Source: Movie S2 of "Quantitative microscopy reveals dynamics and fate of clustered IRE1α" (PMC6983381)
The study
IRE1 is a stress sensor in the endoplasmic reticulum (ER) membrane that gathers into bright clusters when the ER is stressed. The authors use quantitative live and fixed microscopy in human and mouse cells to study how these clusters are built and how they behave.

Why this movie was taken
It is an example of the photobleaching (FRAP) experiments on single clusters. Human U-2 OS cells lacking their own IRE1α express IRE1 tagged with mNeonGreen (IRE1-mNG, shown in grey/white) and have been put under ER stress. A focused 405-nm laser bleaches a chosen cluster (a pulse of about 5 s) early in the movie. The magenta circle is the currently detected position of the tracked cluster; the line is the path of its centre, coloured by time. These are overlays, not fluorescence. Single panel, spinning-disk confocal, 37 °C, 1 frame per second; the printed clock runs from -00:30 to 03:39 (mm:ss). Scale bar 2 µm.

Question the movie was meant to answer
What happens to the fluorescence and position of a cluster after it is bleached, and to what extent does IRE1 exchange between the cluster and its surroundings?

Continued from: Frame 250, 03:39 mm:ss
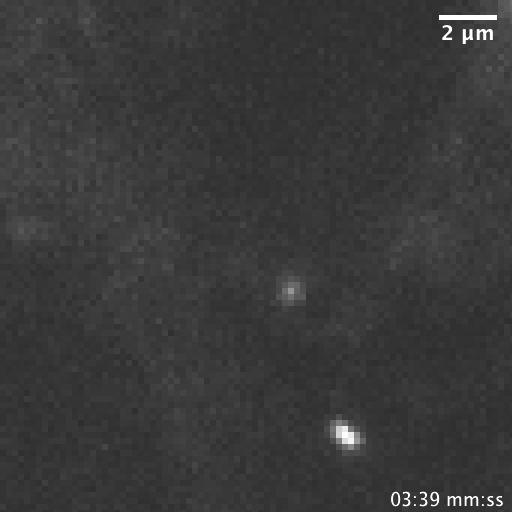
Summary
IRE1 senses misfolded protein in the ER lumen, and under stress some of it gathers into clusters in the ER membrane. From -00:30, these clusters are bright, discrete bodies that move independently. They mostly jostle locally, with occasional jumps, including one 0.9 µm step by the tracked cluster at -00:14, probably carried by remodelling ER. Close neighbours do not visibly fuse.

At about -00:04 the 405-nm pulse produces a broad glow. By -00:01 the tracked cluster, its small partner and nearby haze are nearly dark, while clusters outside the glow stay bright. The mNeonGreen is destroyed locally; the IRE1 probably remains. Within half a minute haze returns to roughly a third of its earlier contrast around the site, consistent with fluorescent IRE1 diffusing through the ER.

The tracked body recovers more slowly. Its contrast with the haze rises unevenly over about 100 seconds, with a dip near 00:50, then holds a low plateau, with a slight further gain after about 03:15. By 03:38 it is a compact spot several times brighter than just after the pulse, but smaller and far dimmer than the original saturated, roughly 2 µm cluster. The last frame repeats this image with a raised display.

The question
The movie answers partly. Bleaching removes nearly all the signal (-00:10 against -00:01). Recovery is real but small: about a tenth of the displayed, saturated contrast by 01:42 and about 15% by 03:38, so the true fraction is probably lower. The haze returns faster than the cluster does, which suggests that most clustered IRE1 exchanges slowly, with a small mobile fraction. In other work only about 5% of cellular IRE1 sits in detectable foci (PMC9217131), so the outside pool need not be small, though locally it is dilute here. Saturation before the pulse, bleaching of nearby ER IRE1, imaging bleaching and changing focus still prevent a reliable percentage or rate.

The bleached body remains mobile, dwelling near one site for tens of seconds and occasionally shifting or making a brief excursion (about 1 µm out and back near 02:57). It is probably the original tracked cluster: a faint patch lies within about 0.3 µm of the tracked position in the first seconds after the pulse and can be followed from there, and none appears at the partner's site. The final spot lies about 2.5 µm from the starting site because it drifted.

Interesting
1. The elongated cluster apparently jumps 3 µm in one second (-00:18 to -00:17), then creeps about 2 µm back over the next 12 seconds. A stretched ER tubule may recoil or a motor may pull it. I am moderately sure it is the same body, but unsure of the cause. Faster imaging with ER and microtubule markers, with and without nocodazole, would test this.

2. Clusters approach closely and part (-00:30 to -00:26; -00:17 to -00:14), although clusters of the isolated lumenal domain on artificial membranes do fuse (PMC11480506). Clusters in cells may resist coalescence or lie in separate membranes. I am confident that they separate, but not that they touch. Fast three-dimensional super-resolution of two-colour IRE1 clusters would show contact and mixing.

3. Some clusters stay elongated and turn, including the unbleached neighbour at 03:38. This may reflect ordered IRE1 or a narrow membrane shape rather than a freely rounding droplet. I am fairly sure of the elongation, less sure of the structure, since two unresolved clusters could look similar. Correlative electron tomography and bleaching half a cluster would test shape and internal mobility.

